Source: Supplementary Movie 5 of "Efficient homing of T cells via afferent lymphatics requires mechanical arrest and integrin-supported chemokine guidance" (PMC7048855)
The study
The authors inject activated mouse CD4 T cells into the lymph vessel that drains into the popliteal (behind-the-knee) lymph node, and test which molecules matter for the cells' arrival, movement and entry into the node's tissue. The subcapsular sinus (SCS) is the lymph-filled space under the node's capsule where such cells arrive.

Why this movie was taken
It compares two T cell populations in the same node. Talin1 is an adaptor protein that integrin adhesion receptors need to function; it was knocked out with CRISPR/Cas9. Green: wild-type (wt) cells. Red: Talin1-/- cells. Blue: second harmonic generation, a label-free signal from collagen. Two-photon time-lapse of an explanted node kept at 37 °C; the movie description places the cells in the SCS. Left: fluorescence image with cell tracks. Right: the tracks alone in matching colours, black at the start. Tracking was automatic with manual correction. The printed clock runs from 0:00:00 to 0:39:31 (read as h:min:s). Scale bar 50 µm (from the figure legend).

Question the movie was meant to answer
How do T cells with and without Talin1 move in the lymph node, and do the two populations differ?

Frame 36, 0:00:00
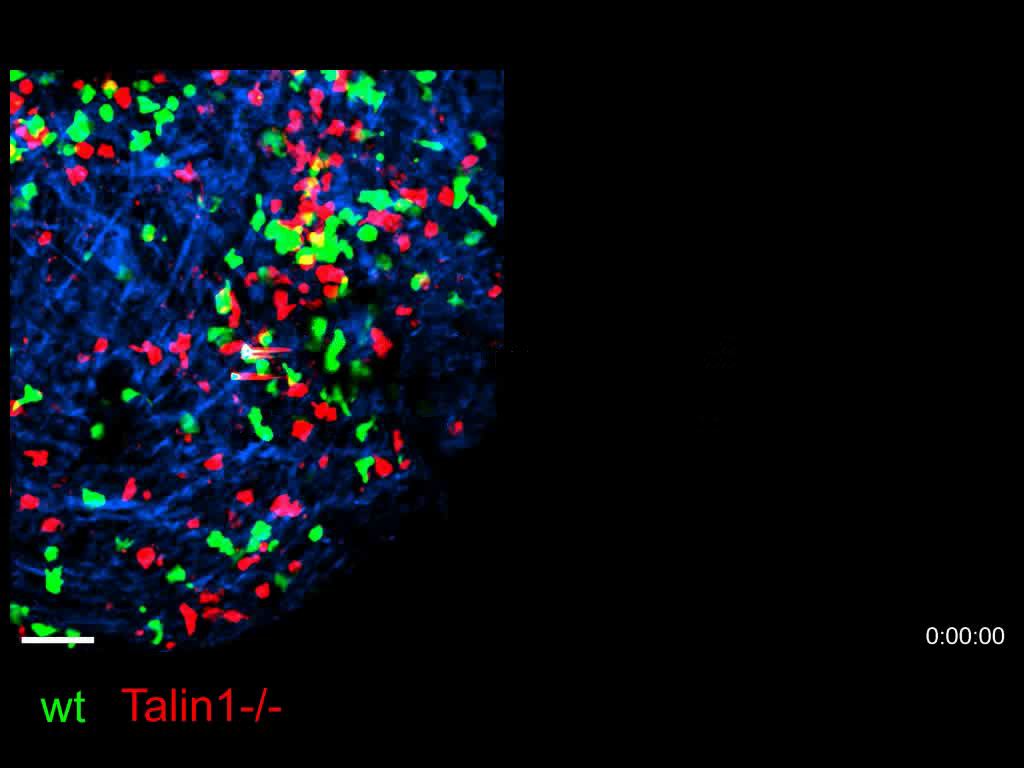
Activated T cells of both genotypes have reached the popliteal node and lie intermixed beneath its capsule, whose collagen fibres appear by second harmonic generation as an open mesh that thins out toward the curved edge of the node. The mesh is seen face-on, so movement inward or outward here is along the sinus, not into the tissue. Lymph carries such cells into the SCS, a space lined by lymphatic endothelium and macrophages. To go further, a T cell must cross the sinus floor. In this study's description of another movie, blocking chemokine receptor signalling hinders that crossing but not crawling.

Crawling on a surface usually needs integrins such as LFA-1 gripping ICAM-1, which SCS endothelium expresses strongly [PMC10452152]. Talin1 binds the integrin's cytoplasmic tail, shifts it to its active form and couples it to actin, so knockout cells should have a working motor but little grip. In the confined interstitium, leukocytes can move without integrins; whether the sinus permits this is the test. Wild-type neighbours control for node condition and chemokine supply.

At time zero both populations are plentiful, so loss of Talin1 has not prevented arrival. The study describes even fixed cells and beads lodging in the SCS, so arrival does not test adhesion. Both genotypes include rounded and elongated cells, and both join a dense cluster; doubly labelled spots there are probably cells overlapping in depth. No tracks exist yet, so shape alone cannot show which cells are migrating.

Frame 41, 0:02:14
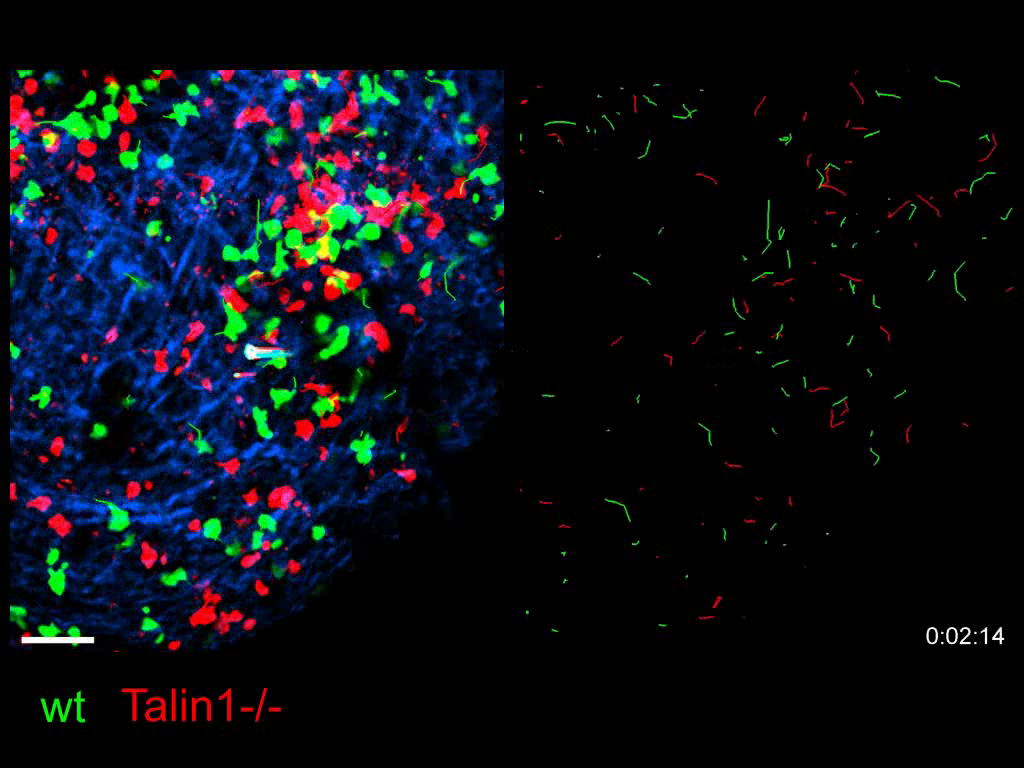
Cells of both genotypes are changing position, so loss of Talin1 does not freeze T cells in the sinus. Over about two minutes, the more mobile wild-type and Talin1-/- cells each leave tracks of roughly 15-20 µm, or about 7-10 µm/min, while many of both types barely shift. Neighbours head in different directions, which argues against tissue drift or a shared lymph current as the main cause. One wild-type cell's track jumps almost 20 µm in the first 22 seconds, but the cell itself shifts only about 5 µm. The track began on a small wild-type body touching it, so the jump is a tracking error.

Several cells also change shape: a knockout cell bends into a crescent, showing that its cortex still deforms, probably driven by actomyosin. Without integrin-actin coupling, such a cell might still gain traction by pushing against neighbours or the sinus walls. Whether knockout cells make sustained headway or only jostle in place cannot be judged from tracks this short.

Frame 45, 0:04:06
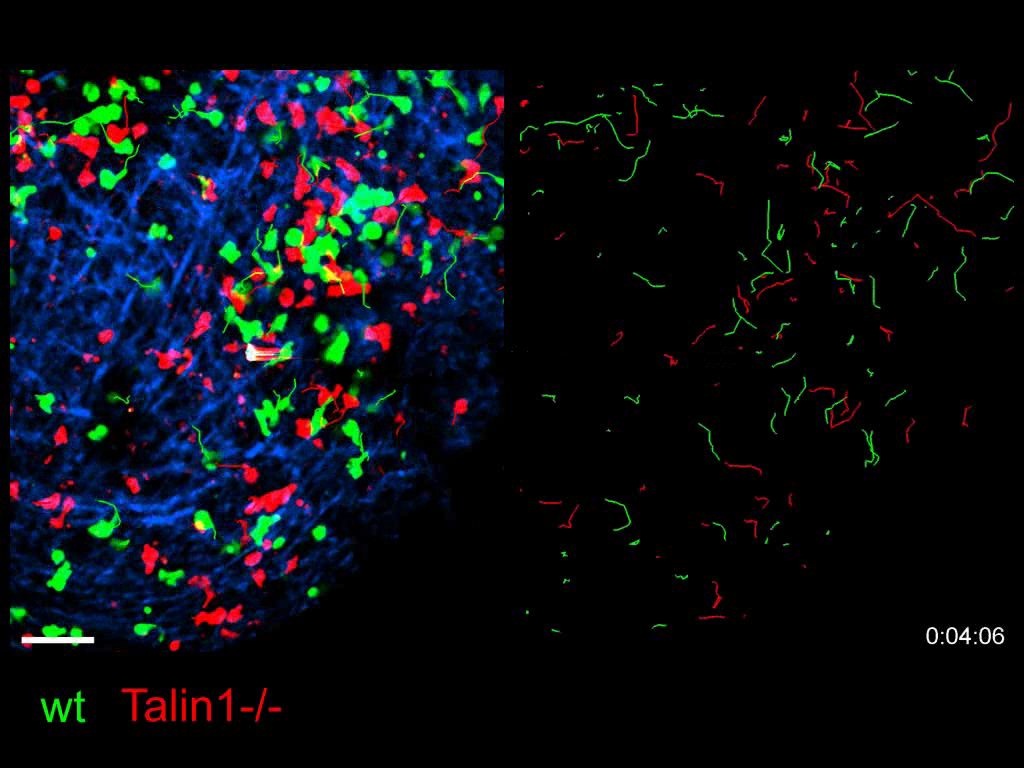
Some Talin1-/- cells now make sustained headway, so at least part of this population can turn its actin motor into travel without talin-activated integrins. Far from the dense cluster, near the field's side border, one knockout cell leaves a knockout clump and is tracked for about 40-45 µm since the start, roughly 10 µm/min. On the way it merges with a resting knockout cell, then emerges on the far side while that cell stays put, so the contact neither stopped nor carried it. Toward the capsule edge, another advanced about 15 µm in this interval with its track trailing behind it, which is more than jostling in place. Such cells probably gain traction from friction or from pushing against walls and neighbours, though residual Talin1 in incompletely edited cells, or talin2, could contribute.

Wild-type cells show a similar spread: several crawl on along curving paths, others turn back, and many stay almost put. Paths still diverge between neighbours, favouring self-driven movement over flow. So far no clear genotype difference is visible; four minutes is too short to compare persistence.

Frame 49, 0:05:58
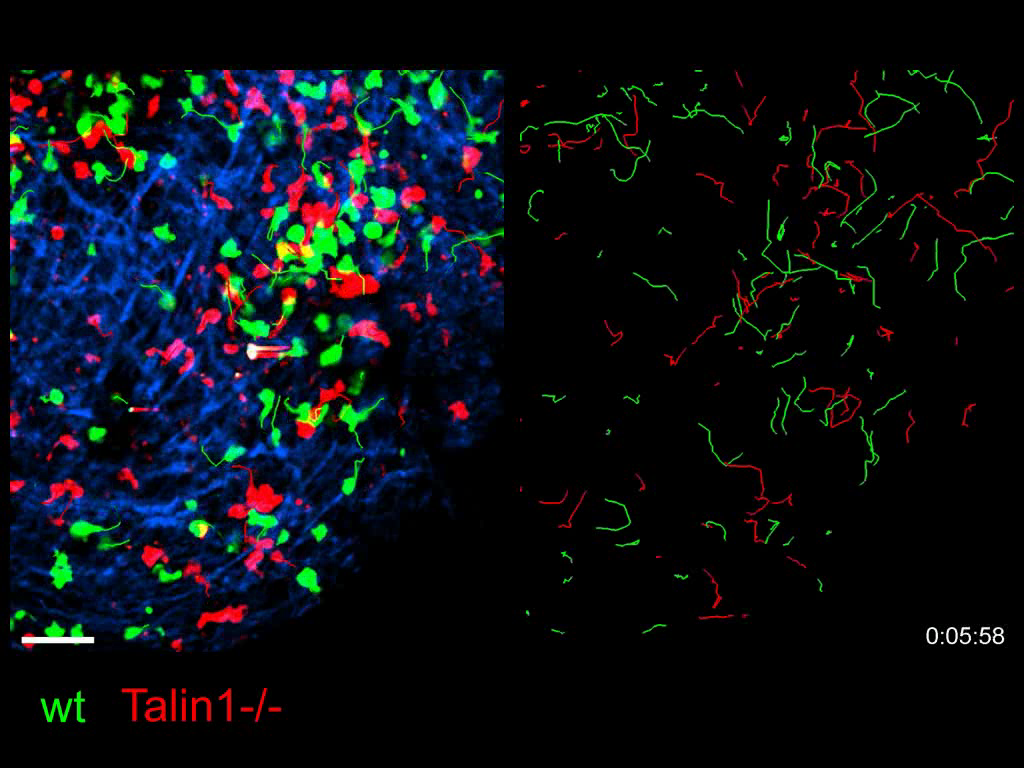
Both populations now alternate between runs, turns and pauses, so Talin1-/- T cells seem able to redirect as well as advance. The knockout cell advancing near the capsule edge turns sharply and covers roughly 15 µm over the interval, about 8 µm/min, narrowing as it goes, until it runs into a clump of other knockout cells. A wild-type cell that started close to its track also makes a sharp turn, probably as its actin-rich front re-forms on another side.

In the dense cluster, a few wild-type cells at the edge of a compact group become separately visible as rounder cells within the last minute, while the core stays packed. Some contacts may be loosening, or some cells may have shifted in depth. Many cells of both genotypes still barely travel, including wild-type cells with intact Talin1, so having the adaptor does not guarantee migration. The longer tracks still overlap in length and curvature, giving no clear genotype difference by eye.

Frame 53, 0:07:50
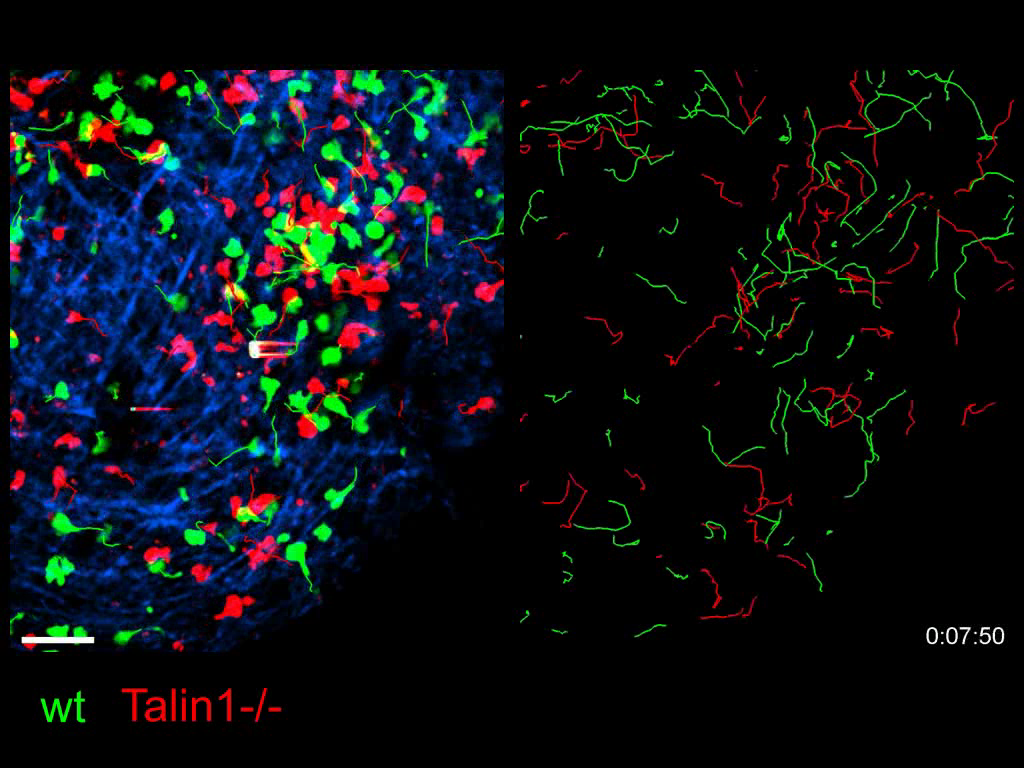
Runs continue in both genotypes, and some resting or turning cells start or sustain new ones. Near the capsule edge, a wild-type cell that had barely travelled stretches and heads inward from the edge, gaining about 20 µm with its body tapering behind. It has probably polarised, with actin growth in front and myosin contraction behind. The wild-type cell that made the sharp turn keeps its new heading for about 15 µm, so that turn was a true reorientation.

Talin1-/- cells do comparable things: one over the collagen-rich capsule and another at the opposite side of the node each advance roughly 15 µm, about 8 µm/min, in opposing directions. This strengthens the case that knockout cells propel themselves rather than drift. By contrast, the knockout cell that slowed among its neighbours stays stalled.

Speeds still overlap by eye. Cell movement in this projected view cannot show whether either genotype is crossing the sinus floor.

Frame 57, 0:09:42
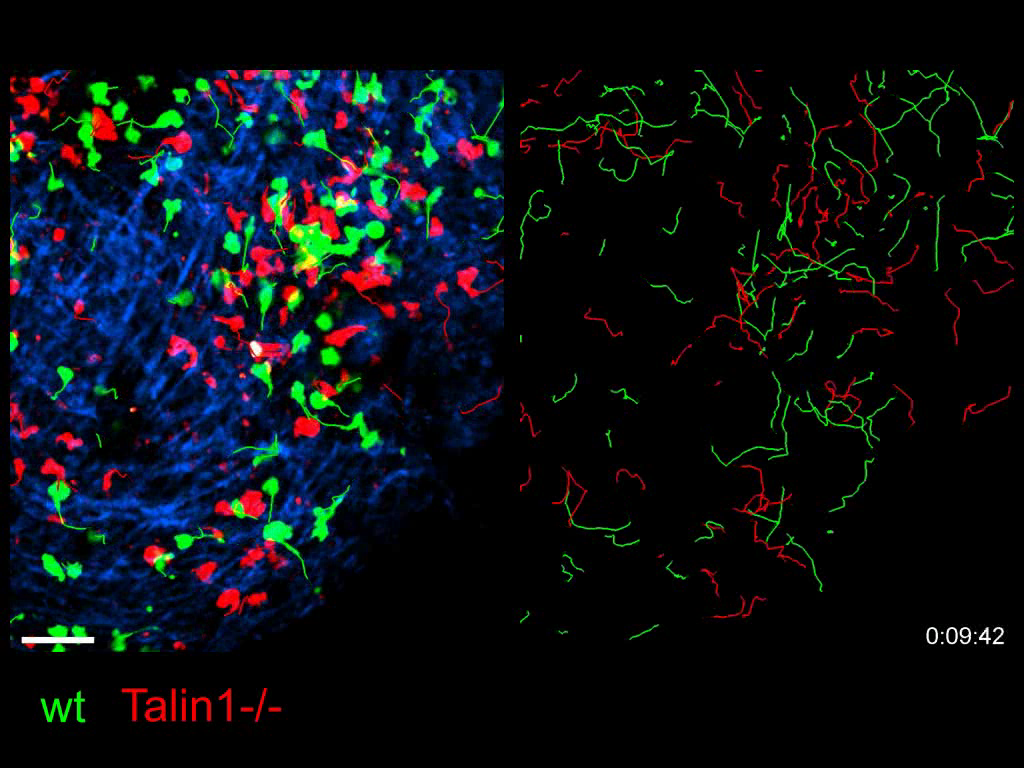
Both genotypes keep switching between slow phases and runs, so T cells here still look motile in bursts with or without Talin1. Along the collagen-rich edge, a wild-type cell that had been heading sideways turns inward and covers about 20 µm across a collagen strand. It first shows a round lobe beyond a narrow waist; then the lobe grows as the rear half shrinks to a thin tail. That is how a leukocyte squeezes through a tight gap, although a second overlapping cell cannot be excluded. The wild-type cell that stretched earlier also continues inward by roughly 20 µm.

Talin1-/- cells still match the speed of such runs: one at the side of the node opposite that edge pulls away from a mixed group at about 8 µm/min, and another moves outward until its track reaches the border of the field and the cell is lost from view.

In the dense cluster, wild-type cells still form a compact patch with knockout cells packed around it. Crowding may hold these cells back, whatever their genotype. By eye the populations still overlap; average speeds would be needed to detect a modest adhesion-dependent difference.

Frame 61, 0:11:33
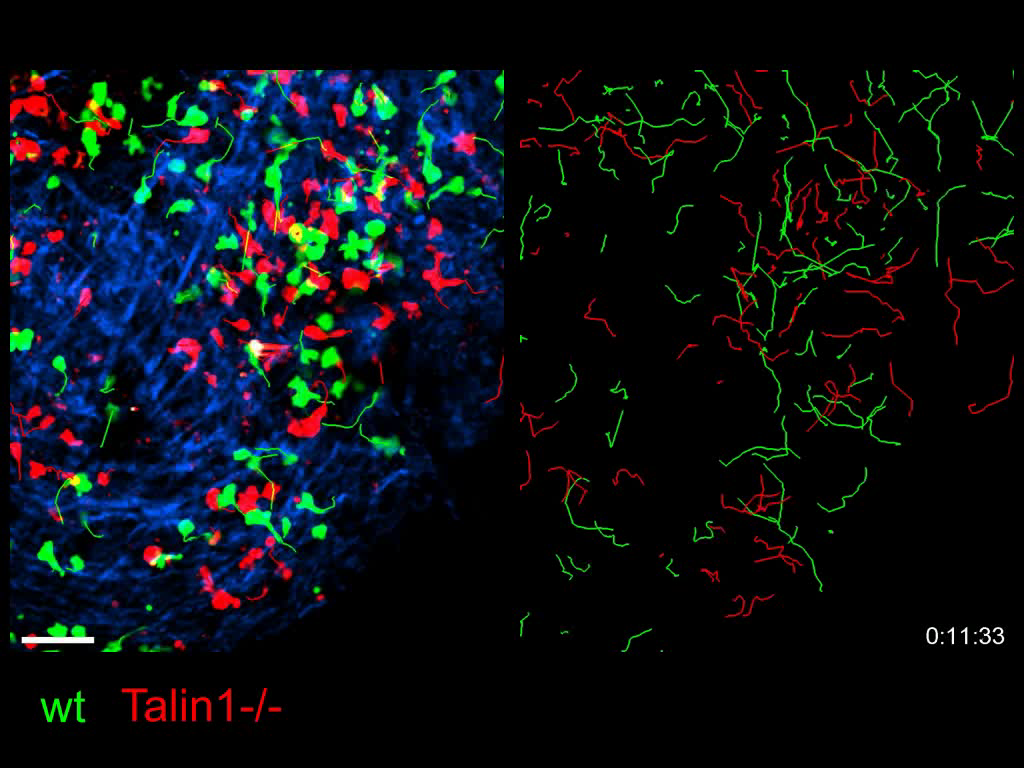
T cells of both genotypes keep travelling in bursts, and loss of Talin1 still causes no obvious arrest. A wild-type cell follows a collagen-rich strand for about 15 µm, gaining most ground in the last 44 seconds. Two Talin1-/- cells also run: one comes in from the node's opposite border for 15-20 µm, and a smaller one cuts across its path for about 20 µm. They meet at the end of the interval, and their overlapping bodies look like one branched cell, but each has its own track. Both drew out while moving, so knockout cells still polarise and cross paths without talin-integrin coupling.

In the dense cluster, the wild-type patch resolves into separate rounded or lobed cells, so its compactness is reversible. Whether contacts loosened or cells shifted in depth is unclear. In a cell-poor area, a dim wild-type cell brightens, probably entering the imaged depth. Its track's sudden 20 µm leap is likely a linking error, because the cell was already faintly there.

The oldest parts of some tracks are disappearing, so track length now reflects recent travel, not total distance.

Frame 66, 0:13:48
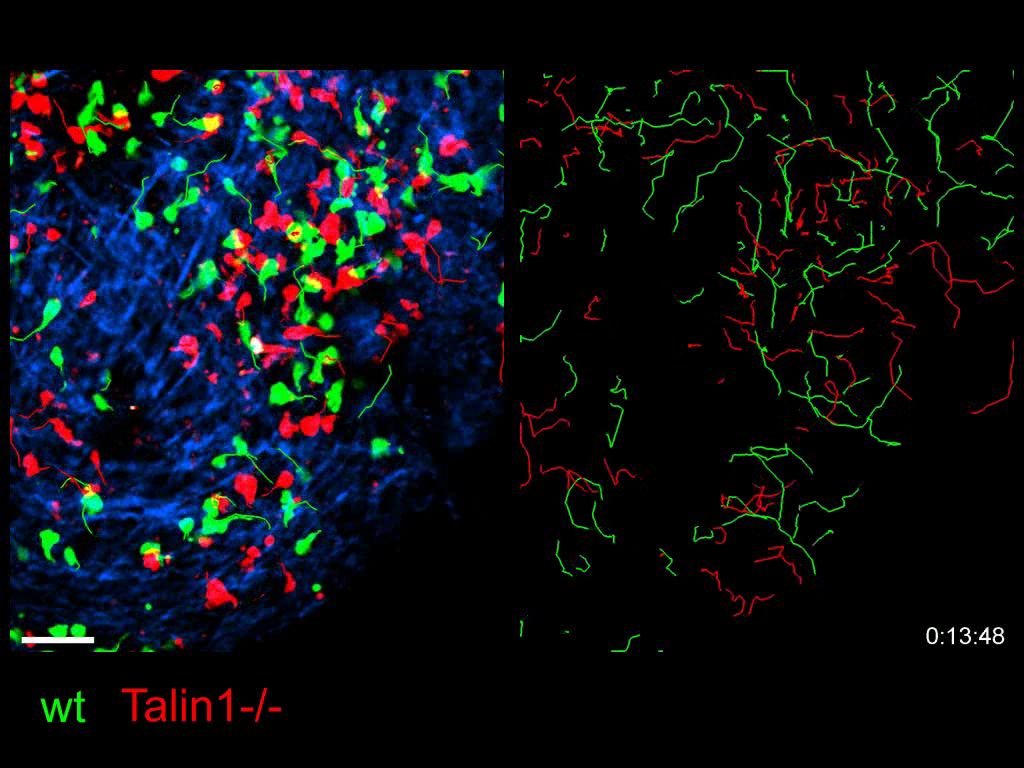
Both genotypes keep migrating in bursts, and the longest clear run of this interval belongs to a wild-type cell. That cell was rounded at the field's side border; it pauses briefly, then takes on a teardrop shape and covers about 25-30 µm inward, roughly 12 µm/min, with its track trailing straight behind. It has probably settled on a single actin-rich front. Two other wild-type cells cross collagen-rich tissue in similar directions, each by about 20 µm or more along its path. They may share a cue or follow the same fibres, but two cells cannot show which.

The two Talin1-/- cells that met come apart again. The smaller one runs up against a resting knockout cell; the larger turns, draws out into a long slender body and advances about 20 µm past the same cell, which stays where it is. So a knockout cell can slip along a neighbour without being held or dragging it. In the middle of the node, a knockout clump resolves into a row of rounded cells with little net travel, so reversible packing occurs in this genotype too.

A few wild-type runs look more persistent, but they were picked by eye, and many wild-type cells remain nearly stationary.

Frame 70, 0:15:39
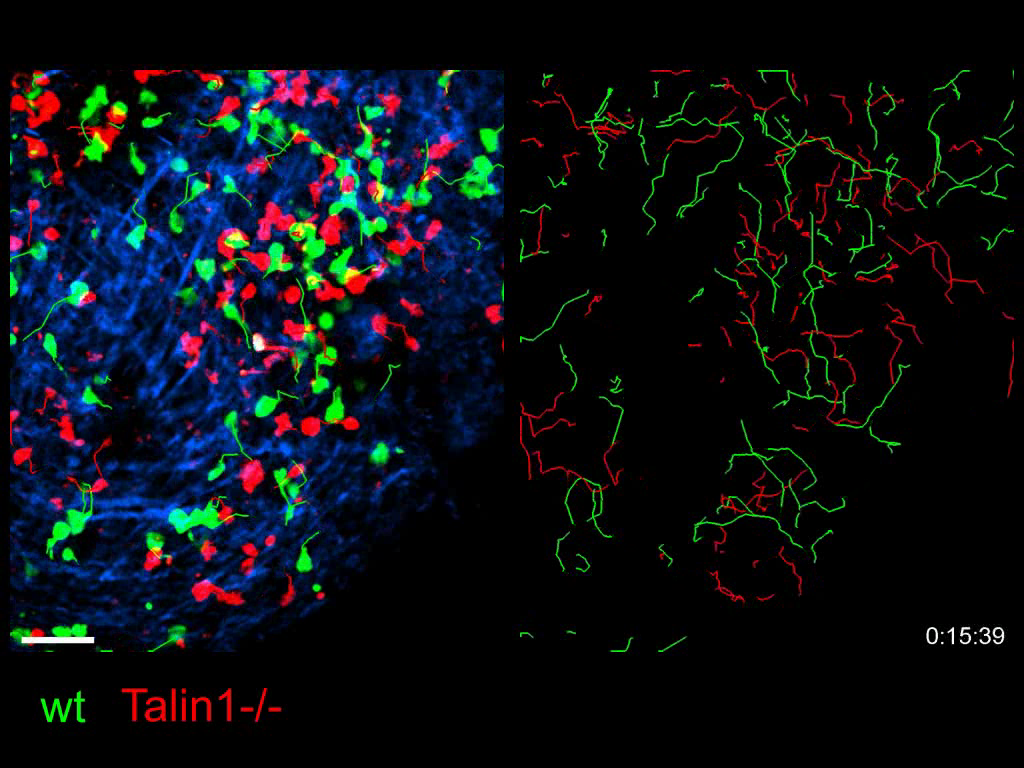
T cells of both genotypes keep crawling, and the knockouts still shift between stretched, compact and travelling states. The wild-type cell that ran in from the field's side border gains another 20 µm or so, at about 11 µm/min on an almost unchanged heading, and ends beside a Talin1-/- cell; its front-rear polarity has been stable for several minutes. Another wild-type cell leaves the collagen-rich edge for the dense cluster, covering about 18 µm.

In the cluster, an elongated knockout cell pulls into a compact, irregular body without travelling, probably by myosin contraction. The knockout row loosens as its end cell moves roughly 12 µm away, and a knockout cell nearer the capsule edge appears to separate from a neighbour and advance 15-20 µm. Talin1-independent force can therefore end contacts as well as drive travel.

The most sustained run is still wild-type, which hints at better persistence but does not establish it. One long, straight wild-type track segment in the cluster appeared within 22 seconds and is probably a linking error.

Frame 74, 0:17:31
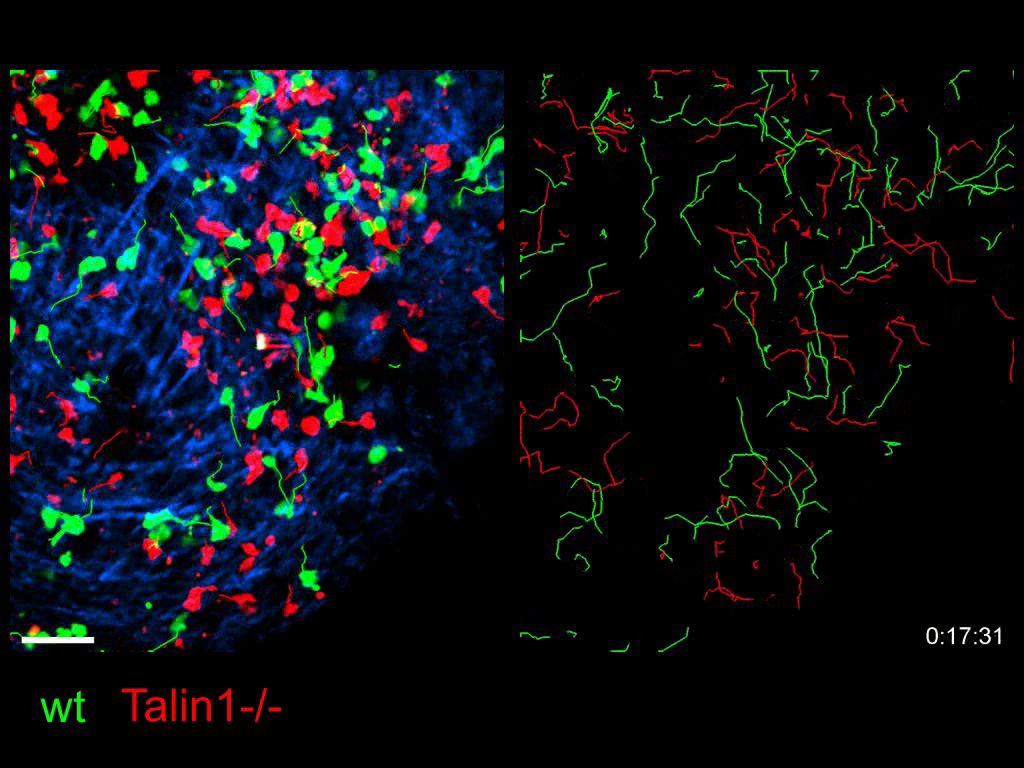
T cells of both genotypes keep breaking contacts and running at similar speeds, so loss of Talin1 still does not abolish either. The long-running wild-type cell leaves the Talin1-/- cell it had met and covers about 20 µm more, at roughly 10-12 µm/min. It bends its path on the way, so its front can be steered as well as sustained. The abandoned knockout cell stretches out and shifts about 12 µm, so that contact did not hold either cell. A second knockout cell, across the node from the capsule edge, advances about 20 µm, matching the wild-type pace.

Along the collagen-rich edge, a wild-type chain separates as one cell moves about 20 µm along a fibre bundle, perhaps guided by it. Another wild-type cell continues roughly 20 µm straight toward the dense cluster, while one near the capsule heads outward, so there is no common inward drive.

Rounded cells of both genotypes remain parked. The longest straight runs still look wild-type, but this remains only a hint.

